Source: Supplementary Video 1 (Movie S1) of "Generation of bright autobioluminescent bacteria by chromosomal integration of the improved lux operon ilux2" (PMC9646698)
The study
The author mutates and screens the proteins of the bacterial bioluminescence system (lux genes) in Escherichia coli, inserts the resulting operon, ilux2, into the bacterial chromosome, and tests it as a light-emitting label for imaging bacteria without an added substrate or a selection marker.

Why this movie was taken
It is one of five long-term recordings of the labelled bacteria on different foods. Here a slice of raw cucumber in a covered 6 cm dish was inoculated with E. coli Top10 carrying chromosomal ilux2 (1·10^6 colony-forming units by the movie legend; the methods say around 5·10^6). Single panel: the signal is bioluminescence from the bacteria, shown in false colour; only living, metabolically active cells emit light. The cucumber itself is not labelled. Room temperature, Amersham Imager AI 600 RGB, 1 min exposure, one image per hour; printed clock 00:00 to 46:00 hours in the usable frames. Scale bar 1 cm. The food is not named in the frames; it is taken from the legend and file order.

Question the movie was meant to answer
How do the intensity and distribution of the bacterial light on the cucumber slice behave over about two days?

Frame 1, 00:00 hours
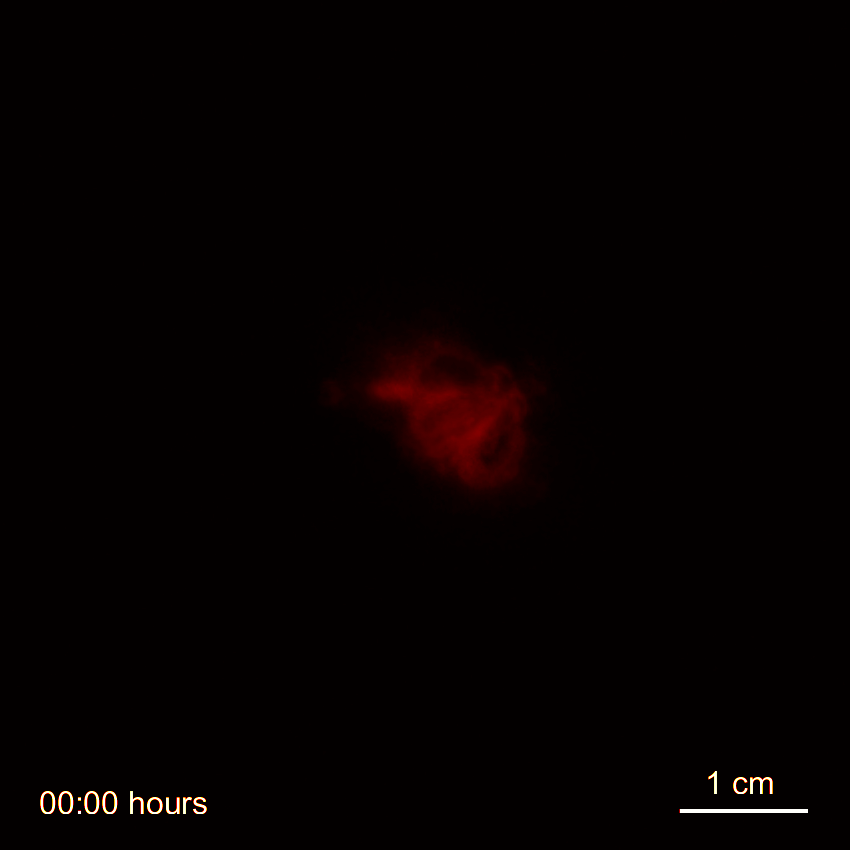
The E. coli on this cucumber slice already emit light, so at the start the inoculated cells are alive and have enough reducing power and oxygen to run the lux pathway. Luciferase (LuxAB) oxidises reduced flavin (FMNH2) and a long-chain aldehyde with O2, releasing a photon. The LuxCDE complex regenerates the aldehyde from fatty acid using ATP and NADPH, and a flavin reductase resupplies FMNH2. The light therefore reports cell number multiplied by metabolic output per cell, and cannot separate the two on its own.

The cut cucumber is the habitat: wounded plant cells release sap with sugars, amino acids and minerals that E. coli can probably use, though room temperature is well below its 37 °C optimum. The experiment asks whether the bacteria multiply, spread and then exhaust this supply over two days.

For now the population occupies one patch a little over 1 cm across and glows weakly on the display scale, as expected for a fresh inoculum of a few million cells. Its streaks and dark oval gaps suggest that the liquid settled unevenly over the tissue, perhaps around seeds or the seed cavity, although the unlabelled slice itself cannot be seen. No growth or spread can be judged yet.

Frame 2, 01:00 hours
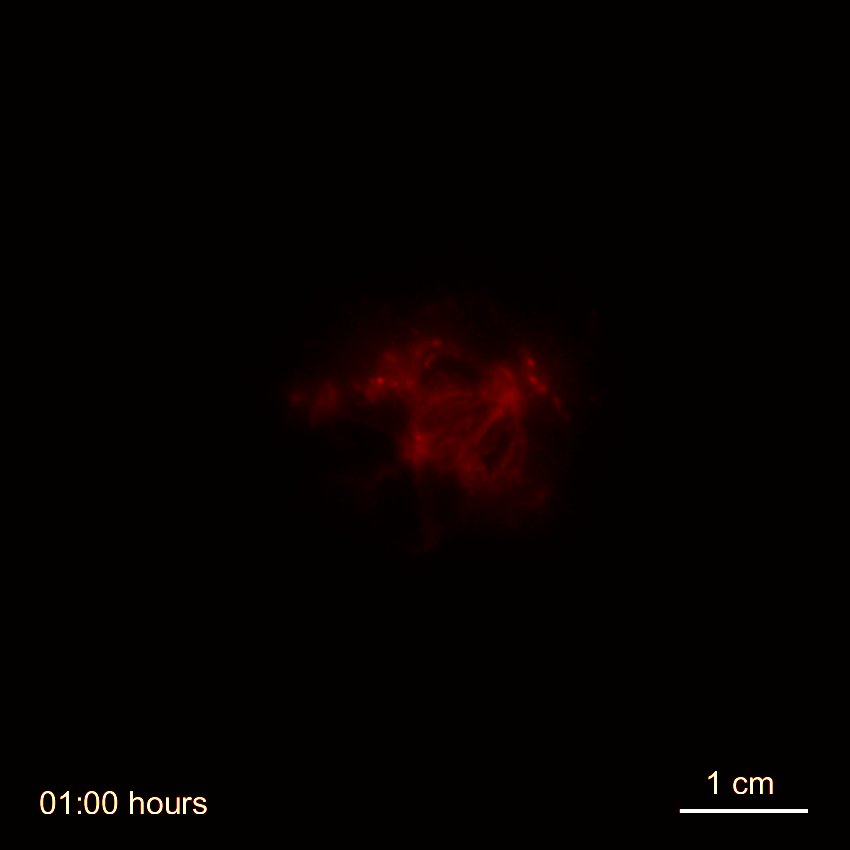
The bacteria are being redistributed over the cut tissue, and the population already emits about half as much light again as at the start. Weak light now reaches several millimetres beyond the first patch, including a faint strip running away from it between dark areas, while the original centre dims by almost a fifth. Within one hour at room temperature, E. coli would probably manage less than one doubling, and division alone could not carry cells this far. The likelier carrier is inoculum liquid mixing with cucumber sap and creeping along wet grooves; swimming might add to it, but motility cannot be resolved here. The extra light probably comes mainly from cells meeting sap sugars and more air in a thinner film, with less shading of one cell by another.

The diffuse glow has sharpened into fine strands, rims around the same oval gaps, and small foci, including a row outside the former edge. As the liquid drains or soaks in, cells probably settle in crevices and along tissue boundaries. The persistent gaps support the idea that the slice's anatomy, perhaps its seeds, shapes the pattern. The foci could hold more cells or better-fed, better-oxygenated ones.

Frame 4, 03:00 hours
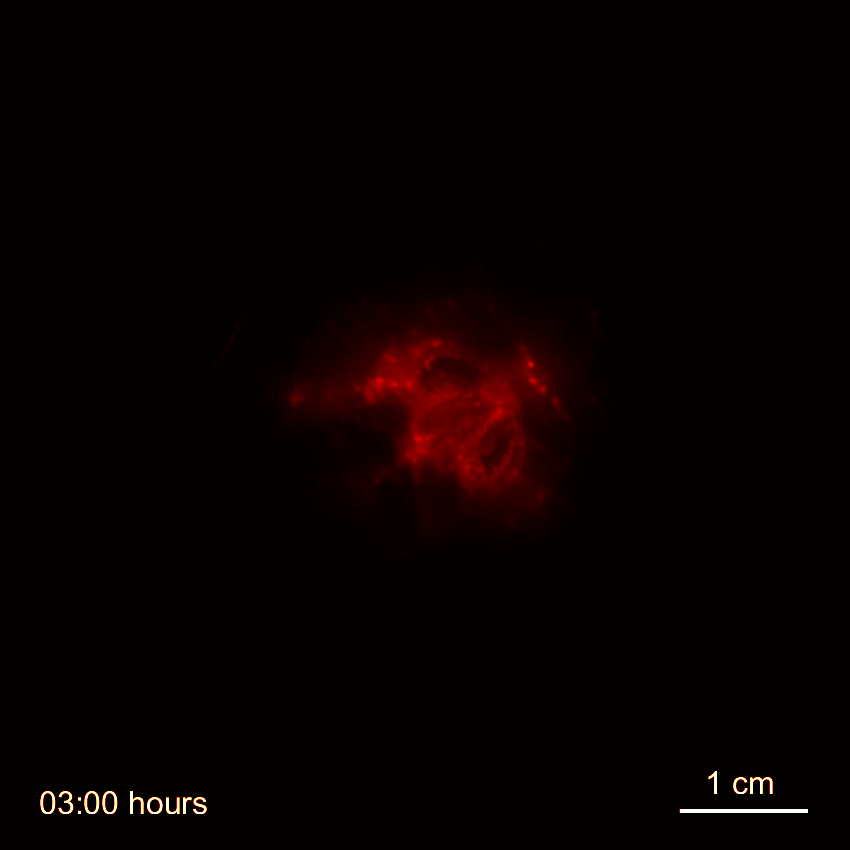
The bacteria are now raising their light output where they settled. Foci, strands and the rims of the gaps all brighten, more between 2 and 3 h than in the hour before, while the patch barely changes outline and gains about half in light over the two hours. Liquid-driven redistribution has therefore largely given way to local activity.

Two processes probably combine. Cells leaving lag on cucumber sugars and amino acids would make more FMNH2, NADPH and ATP, so each emits more. The first divisions would also add emitters, although at room temperature two hours allow perhaps one doubling. The frames cannot separate these contributions.

The response is uneven. The row of foci beyond the patch stays in place and brightens strongly, which suggests cells lodged in fixed, favourable niches. The diffuse film between the patch and its outlying focus gains only about an eighth. The faint strip leading away from the patch brightens a little, though light scattered from the patch could explain that. A very faint arc of dots also appears along what is probably the slice's outer edge, so some inoculum may have run that far, unless the peel is catching light from the patch.

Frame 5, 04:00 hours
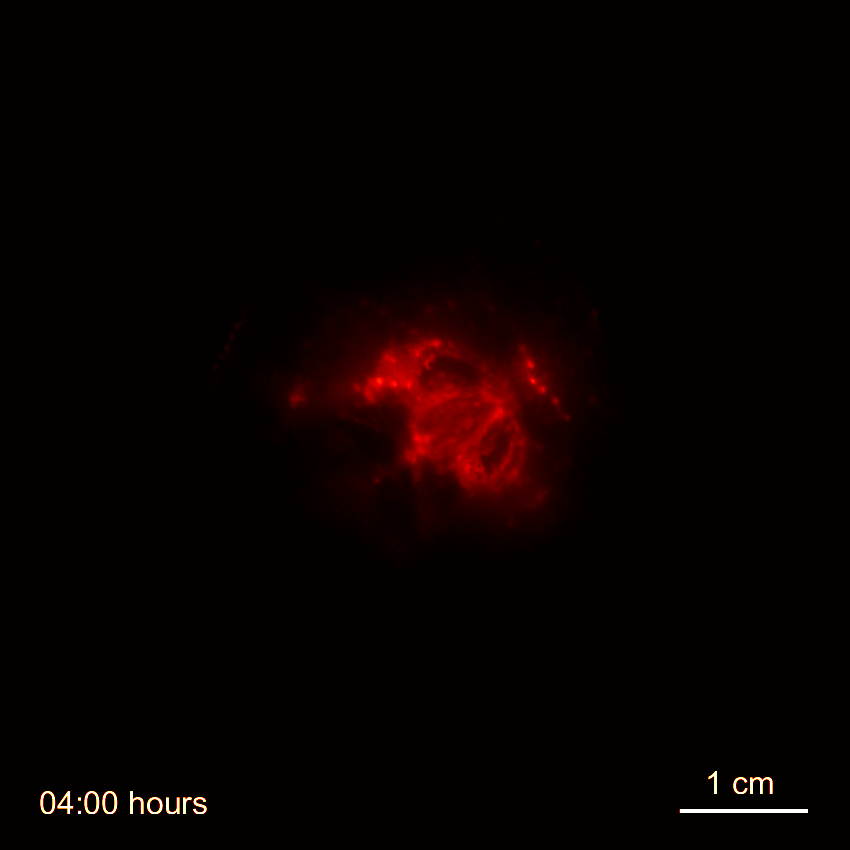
The settled E. coli keep raising their light output in place, without clearly colonising new ground. The strands, the gap rims and especially the lobe beside the upper gap brighten again, while the patch keeps its outline and gains nearly a third in one hour. This second clear hourly rise fits cells that have left lag and are feeding on cucumber sap. Division probably contributes more with each hour, but richer supplies of FMNH2, aldehyde and oxygen per cell could still explain part of it.

The pattern is also becoming more local. At the far end of the outlying row, a barely visible spot has become a distinct focus, probably a few lodged cells that have now multiplied or become active enough to detect. On the opposite side, the outlying focus brightens by about 40%, while the diffuse glow between it and the patch stays level. Cells held in crevices therefore seem to do better than those in the thin liquid film, which may be draining or soaking into the tissue.

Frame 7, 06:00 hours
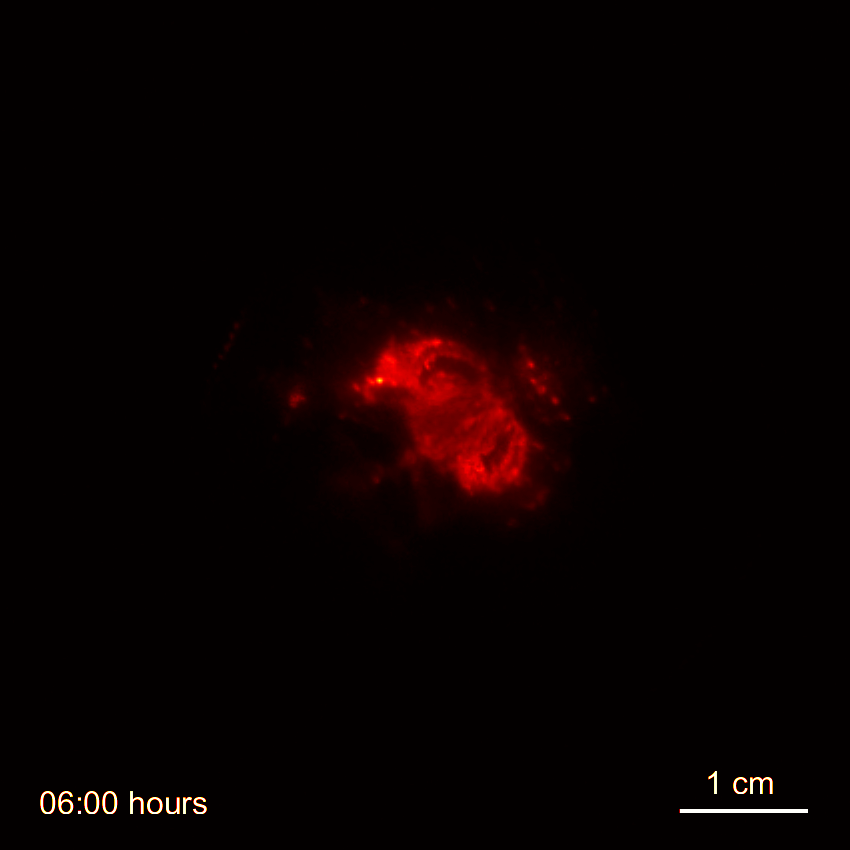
The E. coli population reaches a first peak in total light near 05:00 and has already begun to fall by 06:00, at different times in different places. From 04:00 to 05:00 the patch brightens most in the lobe beside the upper gap, where one focus now outshines the rest, and around the lower gap. By 06:00 the centre dims and the lobe as a whole levels off, while its focus and the tissue around the lower gap still gain a little. By now division probably contributes substantially, so a fall in total light suggests that output per cell is starting to drop in the thin film.

Bacterial light now also fills the lower part of the upper gap, leaving a narrow dark crescent, and the central strands blend into a more even glow. Cells are probably growing or swimming through the sap film into a less populated area, although creeping liquid could carry them too.

The outlying row starts to dim at 05:00 and falls further by 06:00, so my view of it as a lastingly favourable niche now looks too simple. Local drying, sugar shortage or oxygen limitation could reduce output without killing cells. The surrounding haze also fades from 05:00, while the patch is still brightening and should scatter more light into it, which points to falling activity or loss of cells there.

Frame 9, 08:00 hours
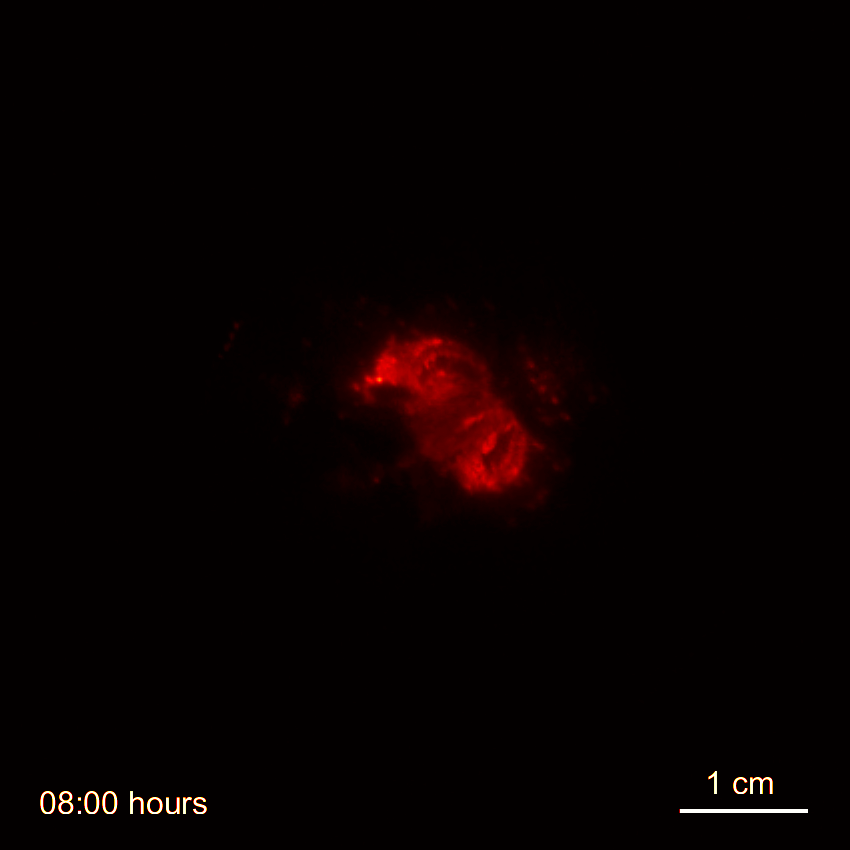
The E. coli population is past its first peak of light output and emits less with each hour across most of the slice. The main patch dims by about an eighth per hour at 07:00 and 08:00, its centre more than the lobe beside the upper gap. The outlying focus nearly disappears, and the outlying row weakens further.

Cells do not have to die for this. Lower FMNH2, aldehyde, ATP or oxygen would cut light per cell even while division continued. Using up the first easily taken nutrients, acid from fermentation or drying of the sap film are all plausible. Some loss is possible too: in another imaging study, fading bacterial light on cucumber slices was attributed to death, confirmed by live/dead staining, and to cells moving 2 to 3 mm into the tissue (PMC8169731). Crowding alone explains it poorly, because the sparse outlying cells fade most.

The decline is not uniform, so a simple camera change cannot explain it. The inner edge of the lower gap brightens and a short streak beside it holds its light, so both stand out more. Bacteria there probably reach moister or fresher tissue, by growth, swimming or seeping liquid, while the older film loses activity. The crescent in the upper gap dims along with its surroundings, so there is no sign of further filling.

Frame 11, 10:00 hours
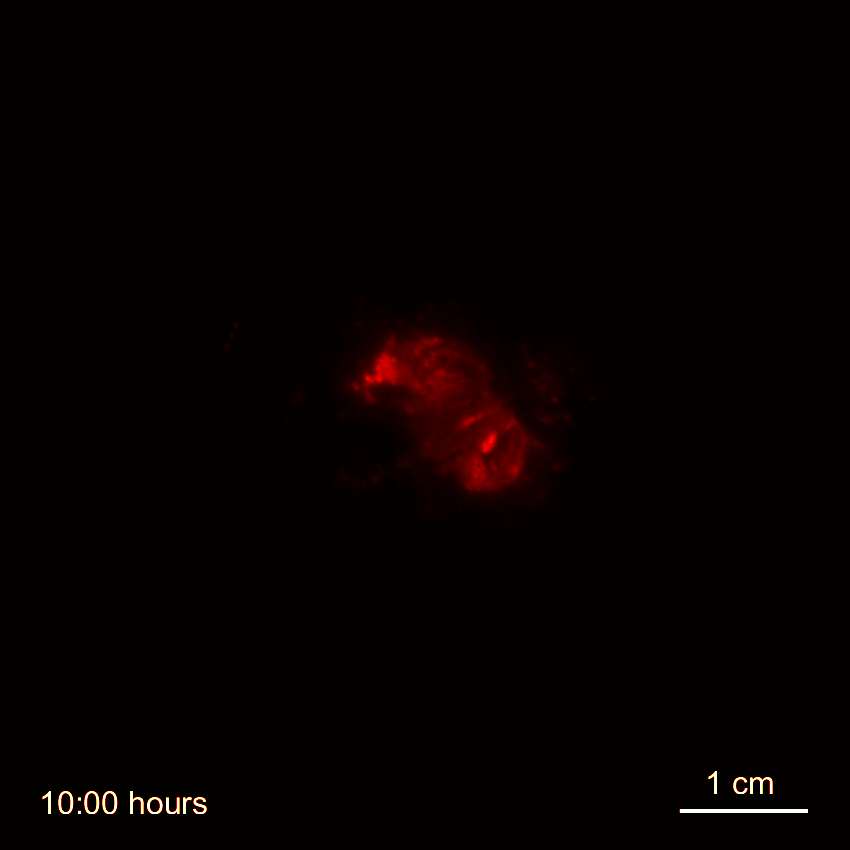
The E. coli are still losing light output over most of the slice, but a few pockets resist. The main patch dims at both 09:00 and 10:00, and the outlying row and diffuse haze nearly vanish, while the outline hardly changes. Light per cell is probably falling as easily used sap nutrients run down, acid builds up or oxygen becomes limiting. The cells may survive, or even keep dividing, in this dimmer state.

A compact group on the inner edge of the lower gap does the opposite: it brightens in place over both hours and becomes one of the strongest emitters, a millimetre or two long. These cells probably have a local supply of sap, moisture or oxygen, perhaps in a crevice or against a seed. Their fixed position favours local growth or activity over the spread into fresh tissue I suggested earlier.

The lobe beside the upper gap stays comparatively bright, but its strongest focus loses its lead by 10:00, so even favoured niches are temporary.

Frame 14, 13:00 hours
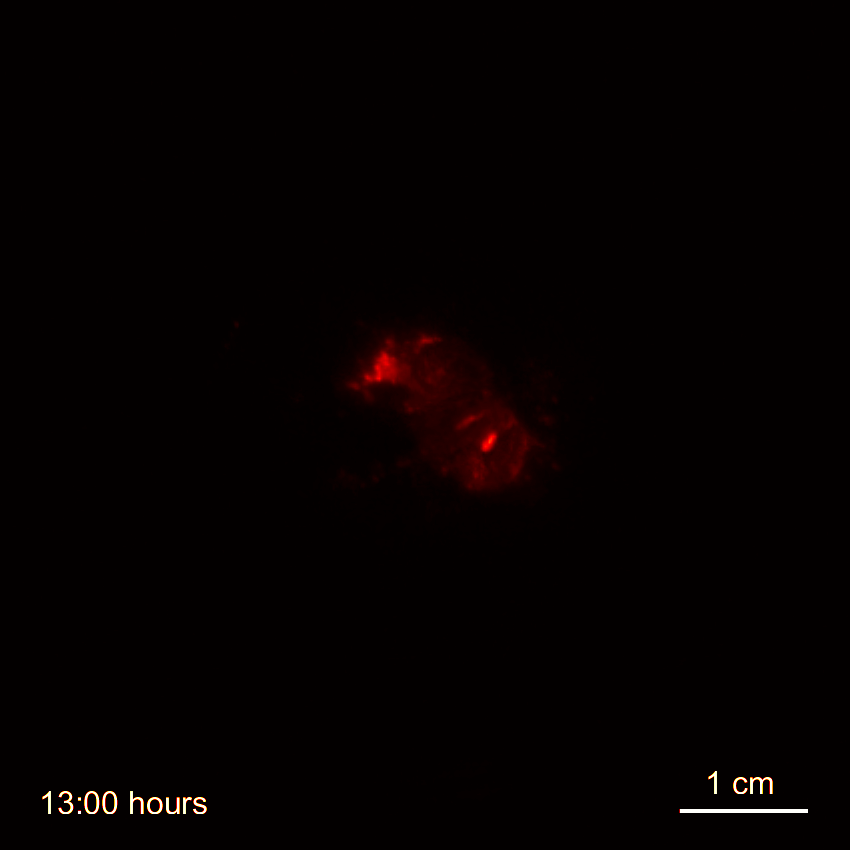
The E. coli population is splitting into a fading majority and a few pockets that stay active. Light from the broad film falls at every hourly step, most clearly in the centre and around the lower gap, and the haze outside the patch thins. The compact group by the lower gap and the lobe beside the upper gap hold their output, and a short streak on the patch's outer rim, near that lobe, becomes more distinct by 12:00 to 13:00.

This contrast weakens oxygen shortage as the general cause I listed earlier, because crowded pockets should run short of oxygen before a thin surface film does, if the bright pockets are indeed the crowded ones. Drying or local loss of sugars fits better, with sap still seeping into the pockets. Wound defences of the cucumber might add stress, but nothing here tests that.

The lobe's persistence shows I was too quick to call its advantage temporary. Steady light could reflect continued division offsetting lower output per cell, or simply sustained metabolism.

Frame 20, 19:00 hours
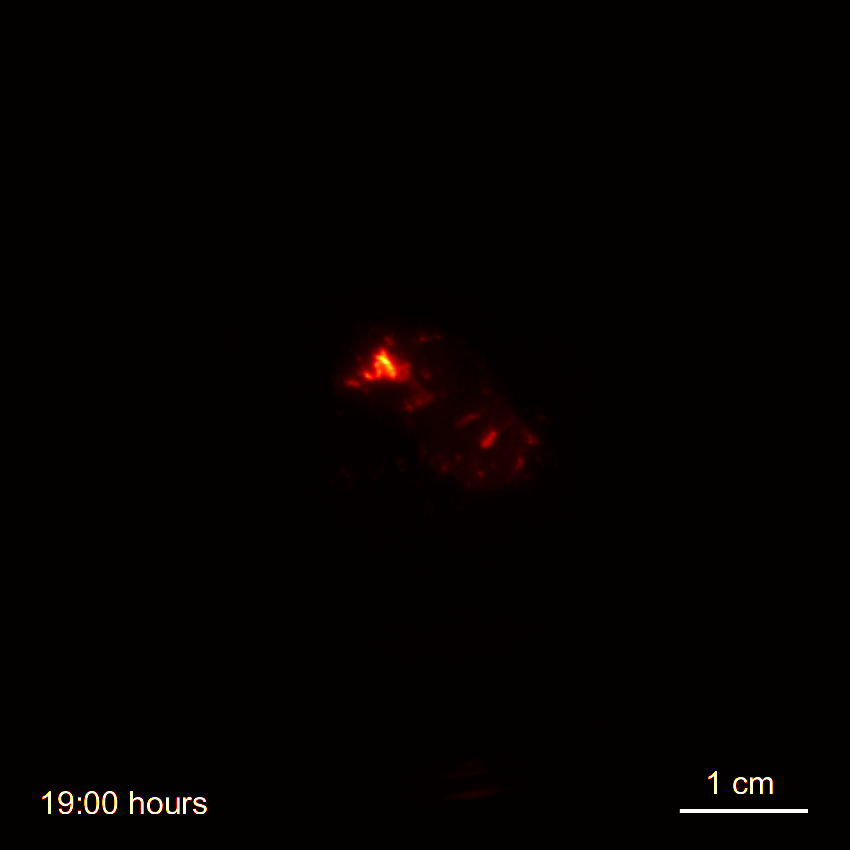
The E. coli in the lobe beside the upper gap have gone through a second, stronger rise, while the broad film keeps losing output. The lobe brightens in place from about 14:00, roughly doubles by its peak at 18:00 as by far the strongest emitter, then slips slightly by 19:00. Growth to a dense microcolony on seeping sap could do this, since it needs only about one more doubling in five hours. A switch to another nutrient, restoring FMNH2 and aldehyde supply, is as plausible: in liquid culture, lux-labelled E. coli can give successive light peaks as they move from one nutrient source to the next (PMC9496673).

Small foci also emerge from the fading film around the lower gap, and a cluster brightens between the upper gap and the centre. These are probably local survivors growing into microcolonies. The compact group by the lower gap slowly dims, so its advantage was less lasting than I suggested.

Faint parallel streaks appear about 3 cm away from about 13:00 and strengthen. They lie at the dish wall, and a dim glow rises with them along the nearest edge of the slice. The wall is therefore probably reflecting light from bacteria at the slice's margin or underside, carried there by liquid, and the streaks are not a colony of their own.

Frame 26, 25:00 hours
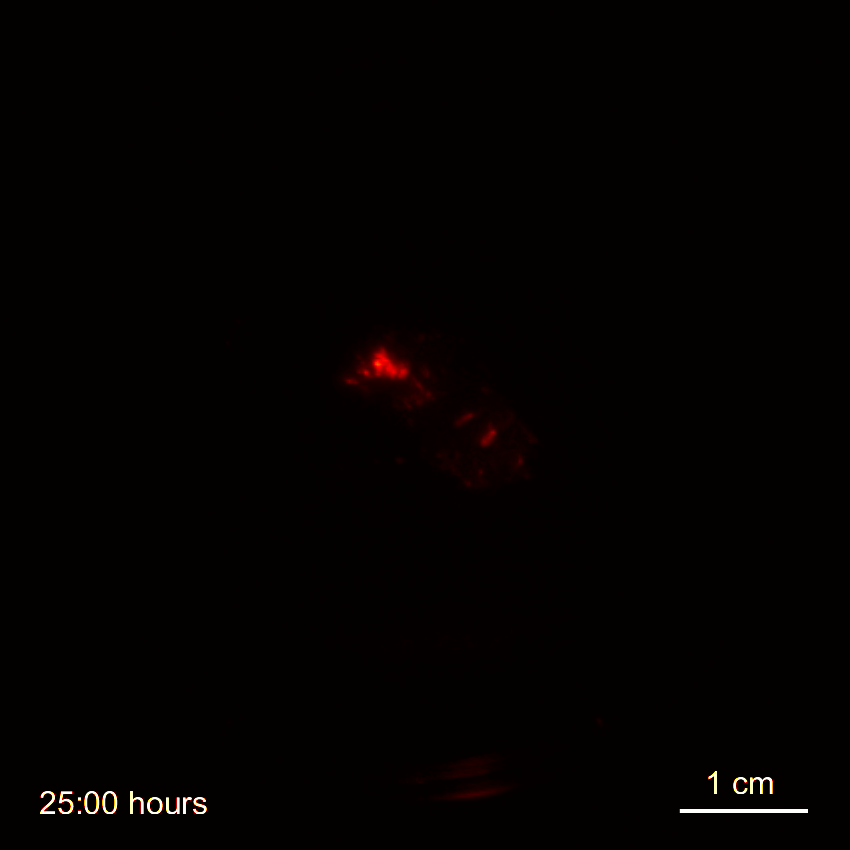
The E. coli in the lobe beside the upper gap are well past their second peak. Their light falls at every hourly step and is about half its 19:00 level by 25:00, and the lobe breaks into separate small foci without spreading. The dense microcolonies have probably used up local sugars or oxygen, or acidified their sap, so each cell makes less FMNH2 and aldehyde. This slow decline suits cells entering stationary phase better than sudden death, though some loss of cells is possible.

The thin film and most foci around the lower gap fade too. The compact group there and the short streak beside it lose about a third of their light, less than the lobe, so these cells probably still receive some sap.

The streaks on the dish wall and the glow at the nearby slice edge brighten together while the lobe dims, and both level off by about 24:00 to 25:00. A population at the margin or beneath the slice is probably still becoming more active there, perhaps fed by sap draining from the cut tissue, hours after the upper surface has begun to starve.

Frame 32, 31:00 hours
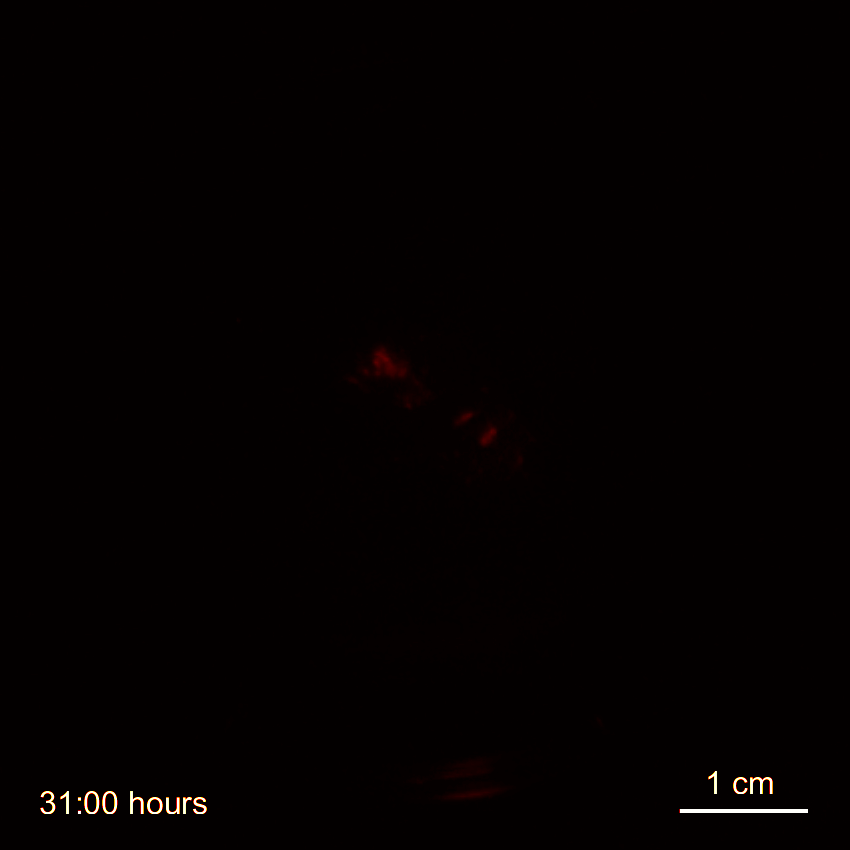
The E. coli in the lobe beside the upper gap are losing most of their remaining light output, about three quarters of it over these six hours. Their light falls at every hourly step, and the sharpest foci fade to a weak, blurred glow without spreading. The densest microcolonies have probably used up or acidified the sap around them, so FMNH2 and aldehyde run short. A decline over hours suits starving cells better than sudden lysis, but gradual death would look the same.

The compact group by the lower gap and the short streak beside it lose only about a quarter to a third of their light. By 31:00 the group is about as bright at its strongest point as the lobe, although the larger lobe still emits more in total. These smaller populations probably draw on their sap more slowly, or are still supplied by it, while the thin film and small foci around them almost disappear.

The streaks on the dish wall and the glow at the slice edge have passed their peak and dim together by about a quarter. The hidden population they probably report is therefore declining too, later and more slowly than the lobe.

